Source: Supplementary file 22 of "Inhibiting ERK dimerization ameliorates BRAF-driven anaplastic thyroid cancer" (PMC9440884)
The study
The authors test DEL-22379, described as an inhibitor of ERK dimerization, and the MEK inhibitor U0126 in four human anaplastic thyroid carcinoma cell lines: 8505c and OCUT2 (BRAF-mutant), CAL62 and HTH83 (RAS-mutant).

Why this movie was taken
It is one of 16 movies, apparently one for each cell line and treatment (DMSO vehicle, DEL-22379 at 1 or 2.5 µM, U0126 at 10 µM). A confluent monolayer was treated with mitomycin C for 2 h to halt proliferation, scratched to make a cell-free gap, washed, and filmed in medium with 10% serum plus the treatment. The file has no individual label; file order suggests HTH83 with DMSO, but line and treatment are unsure (OCUT2 is possible). Single panel, apparently transmitted light, no fluorescent marker. 25 frames; the paper says recordings lasted 20–24 h, but frame interval is not stated, and no clock or scale bar is visible.

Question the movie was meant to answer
How do the cells and the cell-free gap behave over time after the scratch under this treatment?

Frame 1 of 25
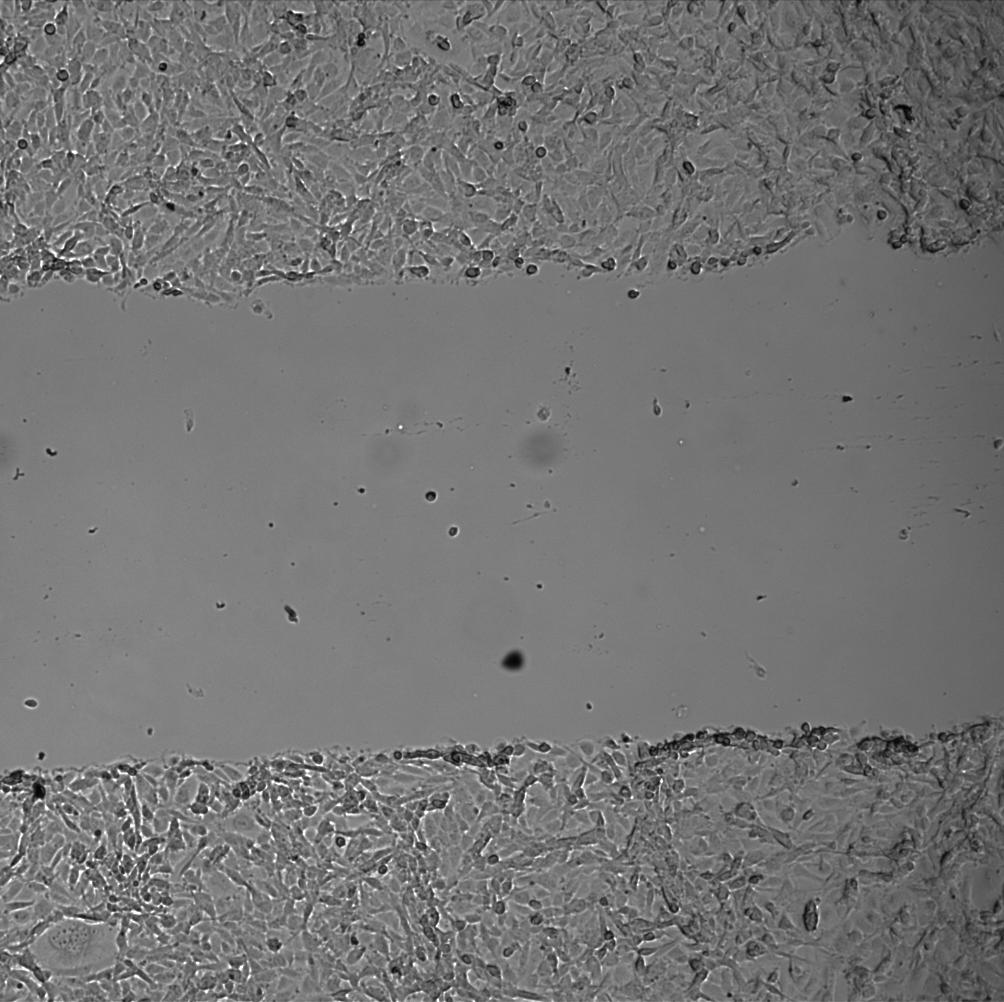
Two sheets of anaplastic thyroid carcinoma cells face each other across a bare strip, freshly scraped clear, and neither has yet begun to invade it. The cells are largely spindle-shaped or polygonal, overlapping in swirls rather than fitting together as a neat epithelium, which suits a dedifferentiated, mesenchymal-like carcinoma. One enormously spread cell in the lower sheet, with a large granular centre, is probably a polyploid or multinucleated giant cell, a form known in this cancer.

The scratch has left both margins damaged: rounded, dark cells and curled clumps line the cut, where cells were probably torn from their attachments and rolled back. Few broad protrusions reach into the gap, which holds only isolated rounded cells and scraped remnants.

In other wounded monolayers, free space and serum growth factors activate Rac-driven actin polymerisation, so edge cells extend lamellipodia, form new adhesions and pull forward. RAS–RAF–MEK–ERK signalling supports this through adhesion turnover, contractility and gene expression, and it is constitutively driven by mutant RAS or BRAF in these lines. Because mitomycin C blocks DNA replication, closure should mainly report migration and spreading. The test is whether these cells can cross the gap under their treatment, which is uncertain here, though possibly vehicle.

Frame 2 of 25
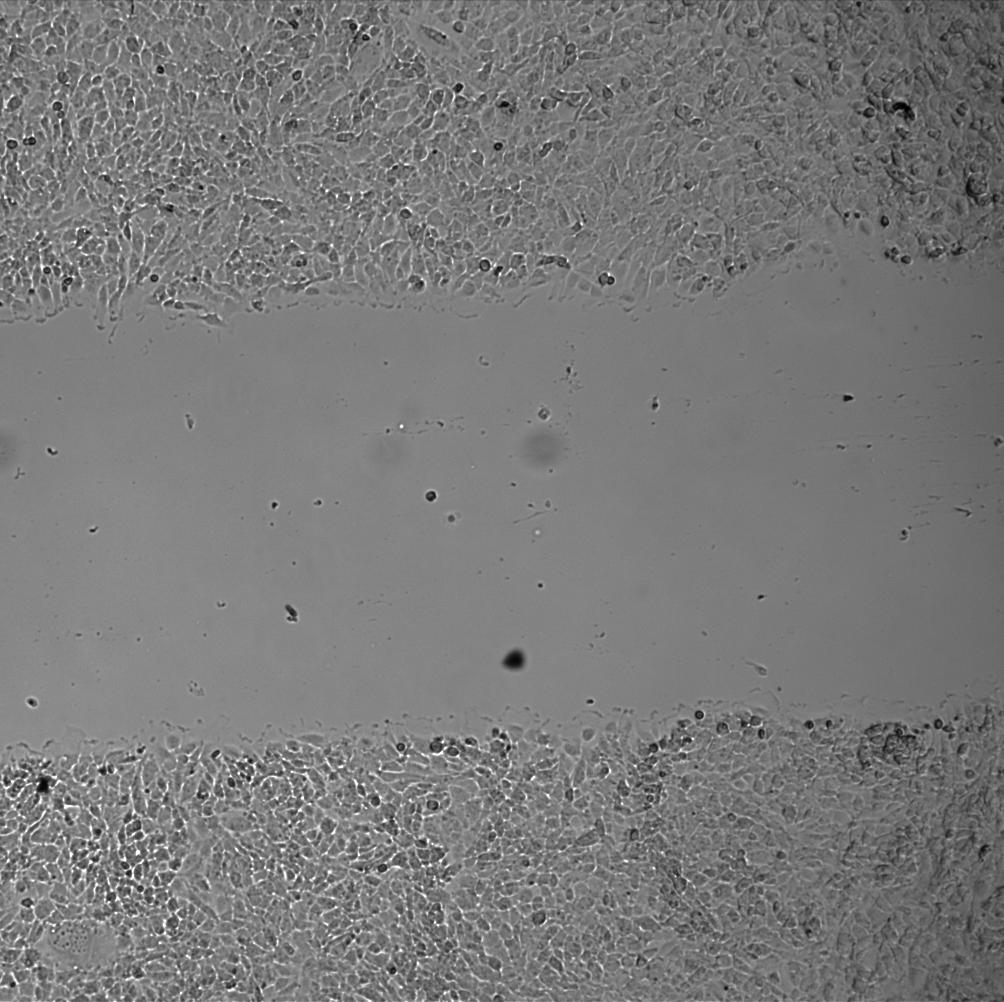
Both sheets have recovered from the scrape and begun to invade. The curled margins have largely unrolled, and edge cells now send thin, flat lamellipodia into the gap, their fronts marked by short, broken ruffles. The gap has narrowed by roughly a tenth, with the two sides contributing about equally. Many rounded cells still sit near the old cut line behind the new lamellae, so this first gain is mostly re-spreading rather than travel of whole cells. Rac- and Arp2/3-driven actin assembly at the free edge is the probable engine.

Cells far from the wound changed too: the retracted spindles have flattened into a tighter, polygonal pavement. The earlier note's mesenchymal-like reading therefore partly mistook temporary retraction for resting shape. Washing, cooling or mitomycin handling probably caused it, with serum and warmth allowing re-adhesion. If 25 frames span 20–24 h, this took about an hour. Such prompt spreading shows that any drug present has not blocked protrusion, but does not identify the treatment.

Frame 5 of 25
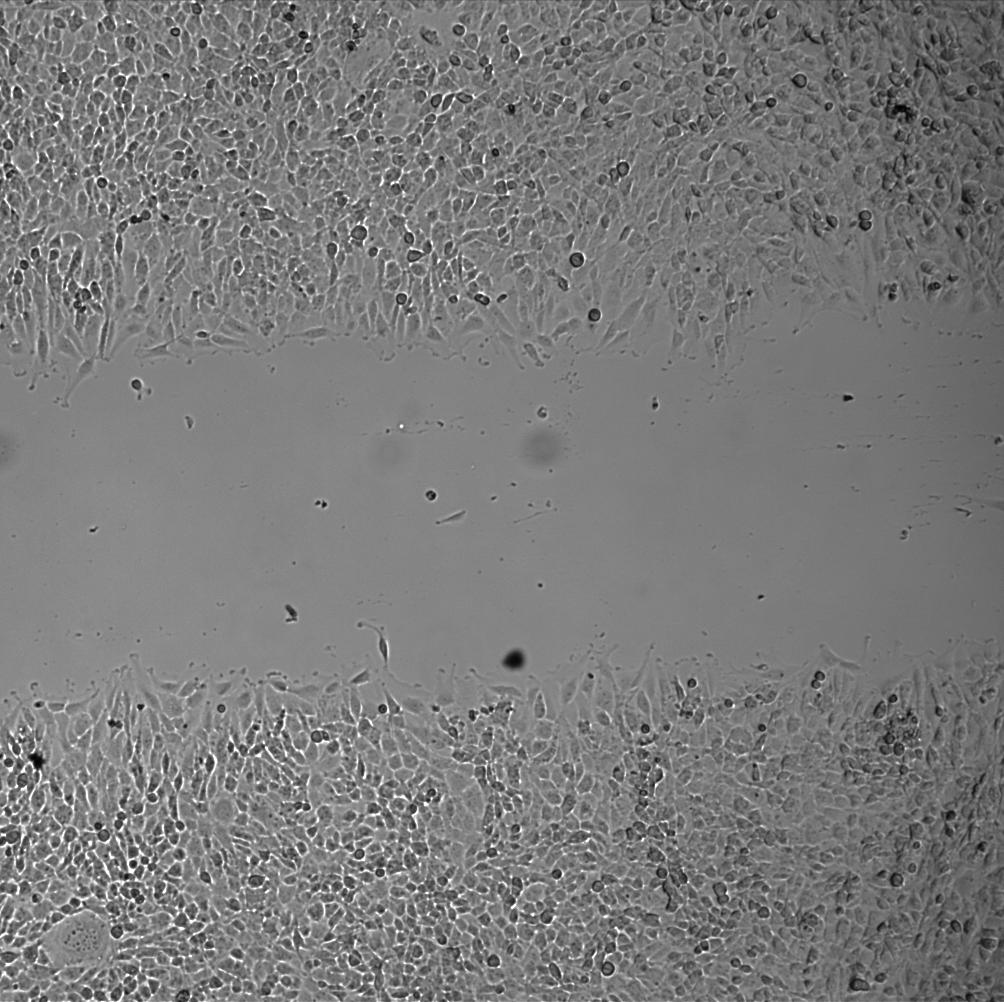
The sheets have moved from spreading to true migration: whole cell bodies now travel into the gap, which has lost roughly another quarter of its width, with both sides contributing. The gain is already shrinking, by roughly a third between the first and last of these three frames, as the quick re-spreading after the scrape gives way to slower crawling. Edge cells have lengthened perpendicular to the wound, each with a protruding front and a trailing body, and cells several rows back align with them in places. Clumps left from the scrape lag behind as neighbours advance past them. Front protrusion, new adhesions and actomyosin pulling at the rear probably drive this.

The front has become ragged, with separate spindle-shaped leaders and one cell almost free of the lower sheet. This suggests weak cell–cell cohesion and restores part of the mesenchymal-like reading. A rounded survivor in mid-gap has spread into a spindle but barely travelled.

More smooth, rounded cells, some paired, appear within the sheets. Some may be dividing, having passed S phase before mitomycin; others may be detaching or dying.

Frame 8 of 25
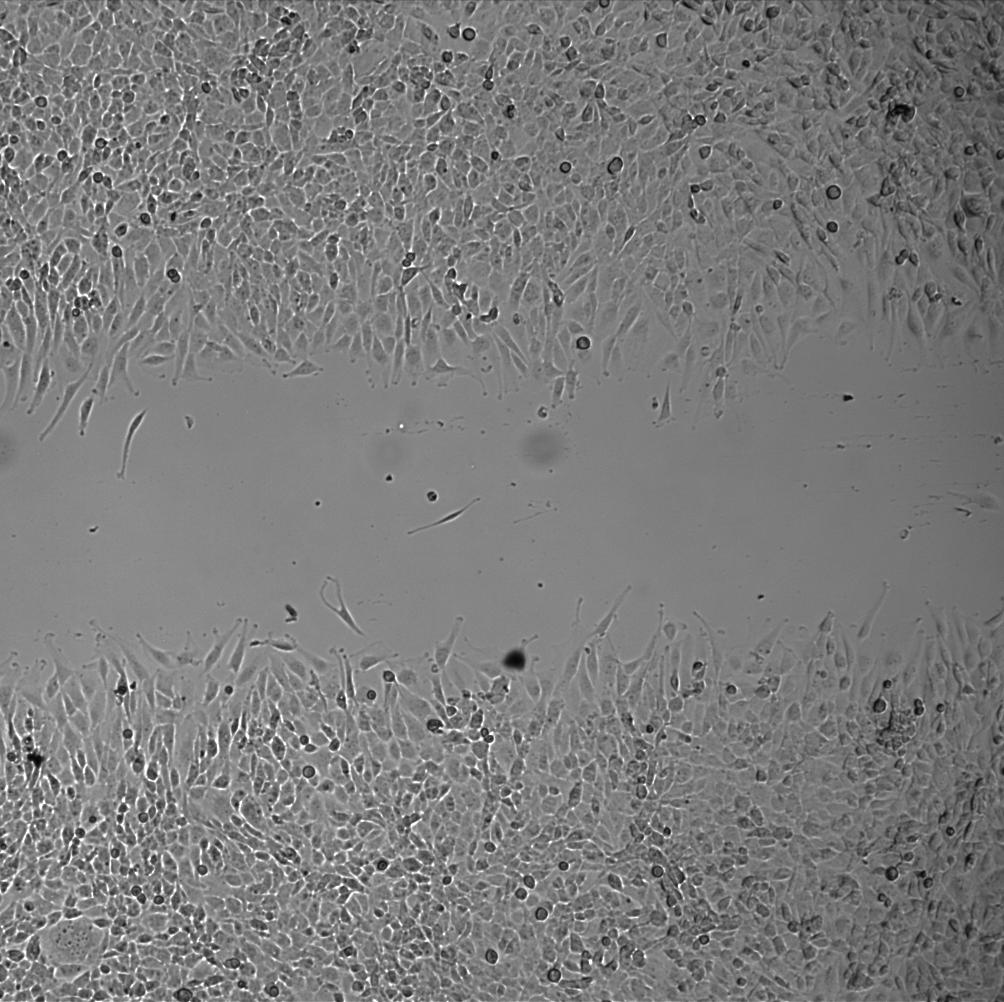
The sheets are still advancing into the wound, taking roughly another fifth of the gap remaining at frame 5. Edge cells now form long, wound-directed spindles, some nearly or wholly separate from the sheet, while rows behind stretch and loosen. Supply from the crowded interior probably sustains this without much division.

Polarity seems to decide who travels. The pioneer from the lower sheet forked into two curved arms by frame 6 yet kept moving for another frame, then slowed sharply, probably as the arms competed for traction. The mid-gap survivor roughly doubled in length with opposed tips but hardly moved, perhaps lacking neighbours to bias one end as the front. A rounded cell that had only just settled near the upper sheet, where frame 4 showed bare plastic, spread within one frame into a spindle and then crawled away into the gap. Cells that come loose can therefore reattach and invade within an hour or two, if the frames are about hourly.

Some rounded pairs appeared or vanished between successive frames, which favours late divisions. One single rounded cell near the upper edge stayed round throughout while carried forward, so arrest or loose attachment is likelier there. Motility remains robust, but the treatment is still unidentified.

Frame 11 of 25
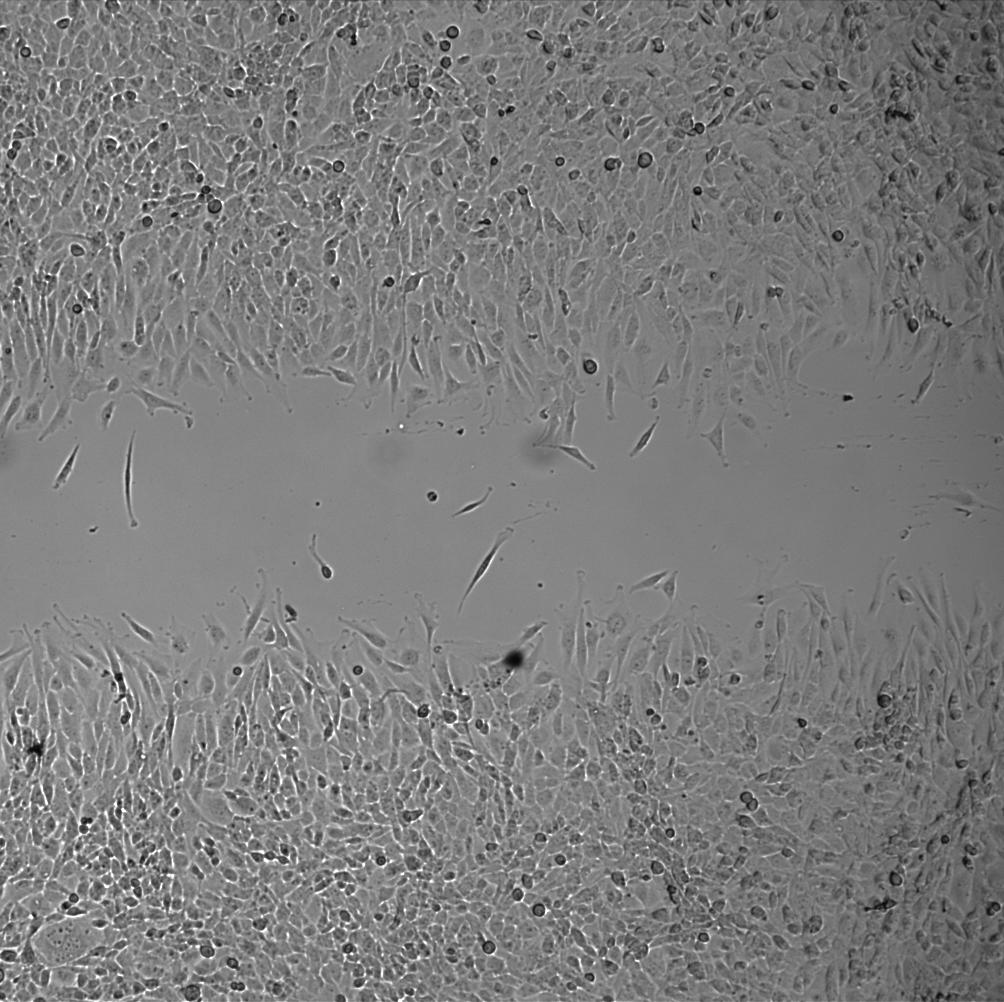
The sheets keep closing the wound at much the same pace, removing roughly another fifth of the space left at frame 8, and more single cells now break out ahead of both edges. One spindle left the lower sheet within a frame and then moved steadily forward, suggesting that weak cohesion lets well-polarised cells escape.

Isolated cells show polarity being settled. The forked pioneer lost its split front, became a single-fronted spindle and moved on, so its slowing was temporary; its body has since rounded behind one thin process, probably through rear contraction, though early mitosis is possible. The mid-gap survivor shortened, then re-extended slightly farther along its axis, so it can break symmetry without neighbours, weakening my earlier guess. Front–back competition between Rac and RhoA–myosin could explain both.

A few cells still divide despite mitomycin. Behind the lower edge, a cell round at frame 8 became a touching equal pair at frame 9, then two flat daughters at frame 10; deeper in that sheet, another rounded at frame 10 and was a pair by frame 11. They were probably past S phase when treated. Against these quick divisions, the round cell near the upper edge, still round and still carried forward, does not look like an ordinary brief mitosis. Wound-directed alignment also reaches deeper into the sheets, consistent with supply from the interior.

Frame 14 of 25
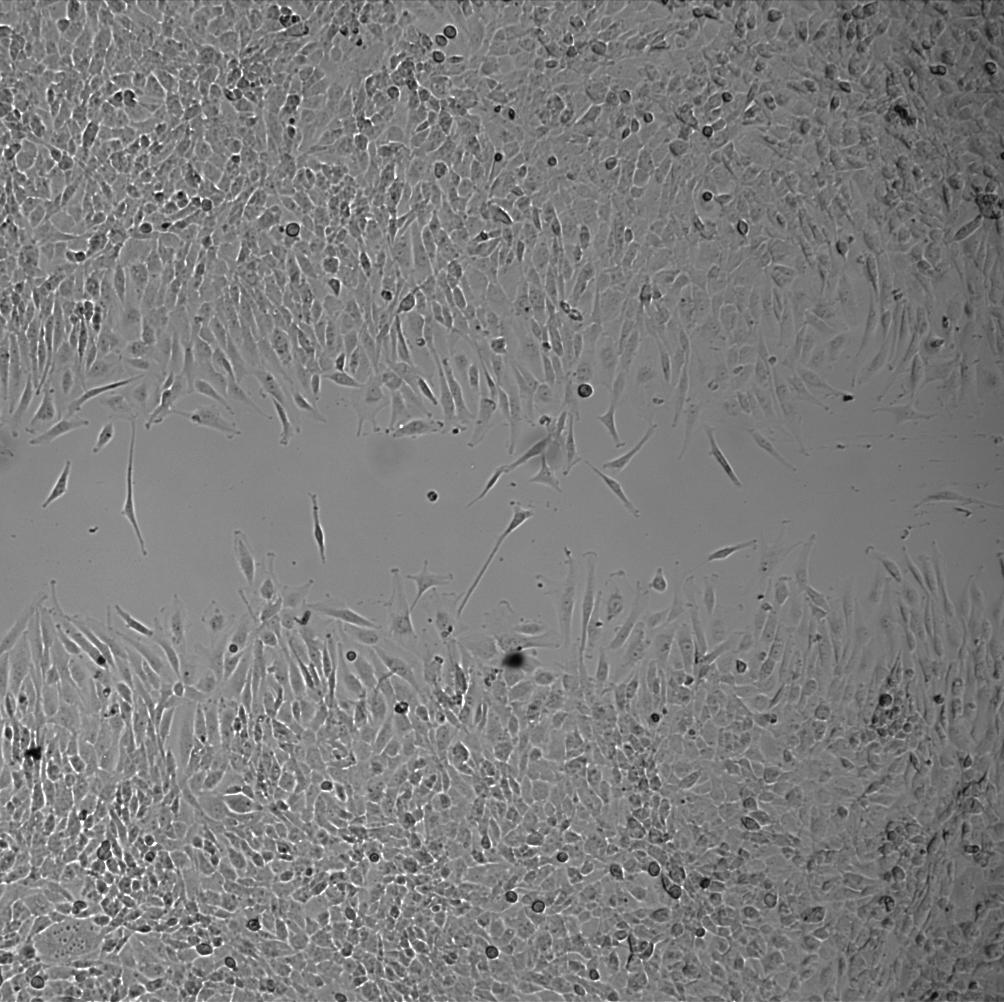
The sheets keep invading at a similar pace, closing roughly another quarter of the gap, and lone cells from both sides now nearly meet in the middle. In one long spindle the body has moved forward behind a broadened front, while its thin tail stays fixed beside the lower sheet. Adhesion release at the rear, rather than protrusion, probably limits this cell.

The rounded pioneer re-elongated within one frame as a single cell, so contraction explains its rounding better than the mitosis I had allowed for, but it then advanced little. Two spindles ahead of the upper sheet touched at their tips, then one moved on, leaving no lasting junction. This fits weak cohesion and possibly contact inhibition of locomotion.

In the upper sheet, a large granular cell ballooned into a smooth sphere at frame 12 and collapsed into a dark granular cluster over the next two frames, probably dying, perhaps from mitomycin damage. The persistent round cell remains round and is still carried forward.

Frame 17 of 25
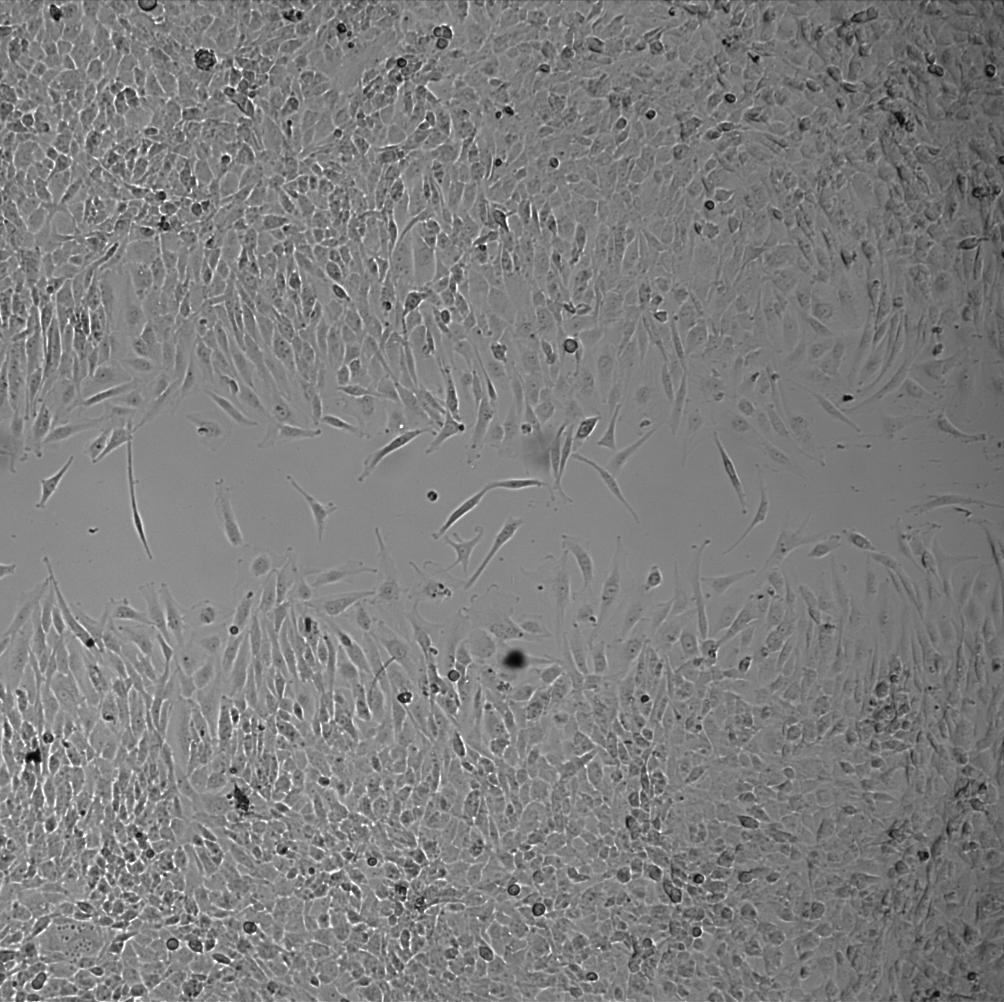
The sheets are still invading, removing roughly another fifth of the remaining gap, but their advance in absolute width has dropped to little more than half that of the previous three frames. A few cells now almost bridge the gap. Two spindles in line extend from the upper sheet to cells ahead of the lower one, probably through transient end-to-end contact rather than stable junctions. A cell that left the lower sheet crawls steadily behind a broad, flat front.

The long-tailed spindle corrects my idea that rear release was limiting: its tail shortened while its front stayed put, and its body slid back. Protrusion probably stalled there, perhaps as cells came close in front.

The persistent round cell flattened within one frame, at frame 15, and then crawled toward the gap as one granular, angular cell. It was therefore alive and did not visibly divide after at least eleven frames round. Either it re-adhered after loose attachment, or it left a long mitotic arrest without dividing, a known outcome called slippage (PMC7098889). A different cell behind it has now rounded up.

Within the lower sheet, a large cell rounded away from its neighbours, became granular, then shrank to a dark clump over three frames; another in the upper sheet ballooned at frame 16 and turned granular. Both probably died, possibly after mitomycin damage, yet surrounding migration continued.

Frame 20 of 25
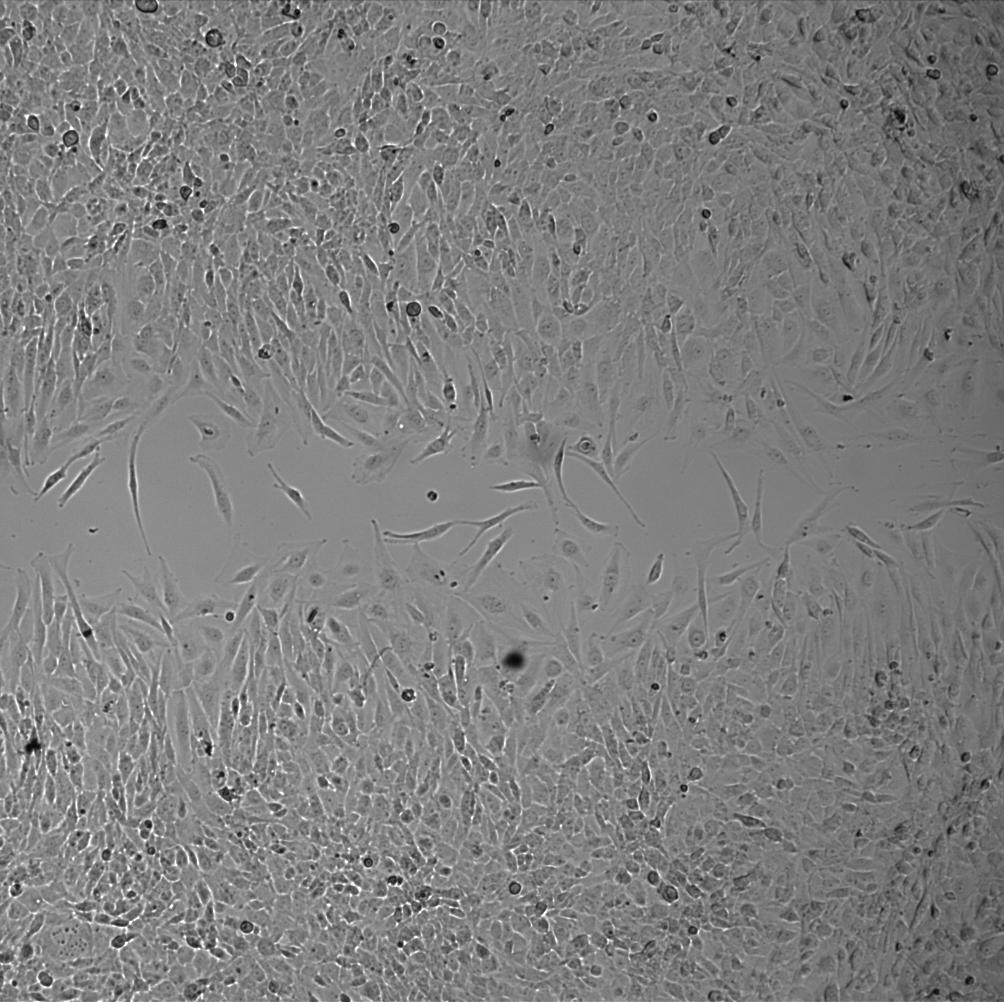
The sheets are still converging at the slower pace seen by frame 17, and have taken about a quarter of the remaining gap, with cells now in contact across the centre and far side while a clear strip persists elsewhere.

Encounters between cells probably contribute to the slowing, though it began before most of them met, so thinning of the loosened sheets may matter too. The two in-line spindles stayed joined one frame, then parted; one shortened while the other turned to lie along the gap and met another spindle. This supports transient contact, perhaps with contact inhibition redirecting protrusion. A long spindle reaching down from the upper sheet kept its lower tip planted as its body shifted back toward that sheet, suggesting opposing pulls within one cell.

The cell that had just rounded behind the upper edge became two-lobed at frame 18 and then two flat cells side by side, probably another late division. In the lower sheet, the probable apoptotic clump broke into smaller granules as migration continued around it. A cell in the upper sheet rounded and stayed round over three frames, so delayed mitosis or early death are both possible.

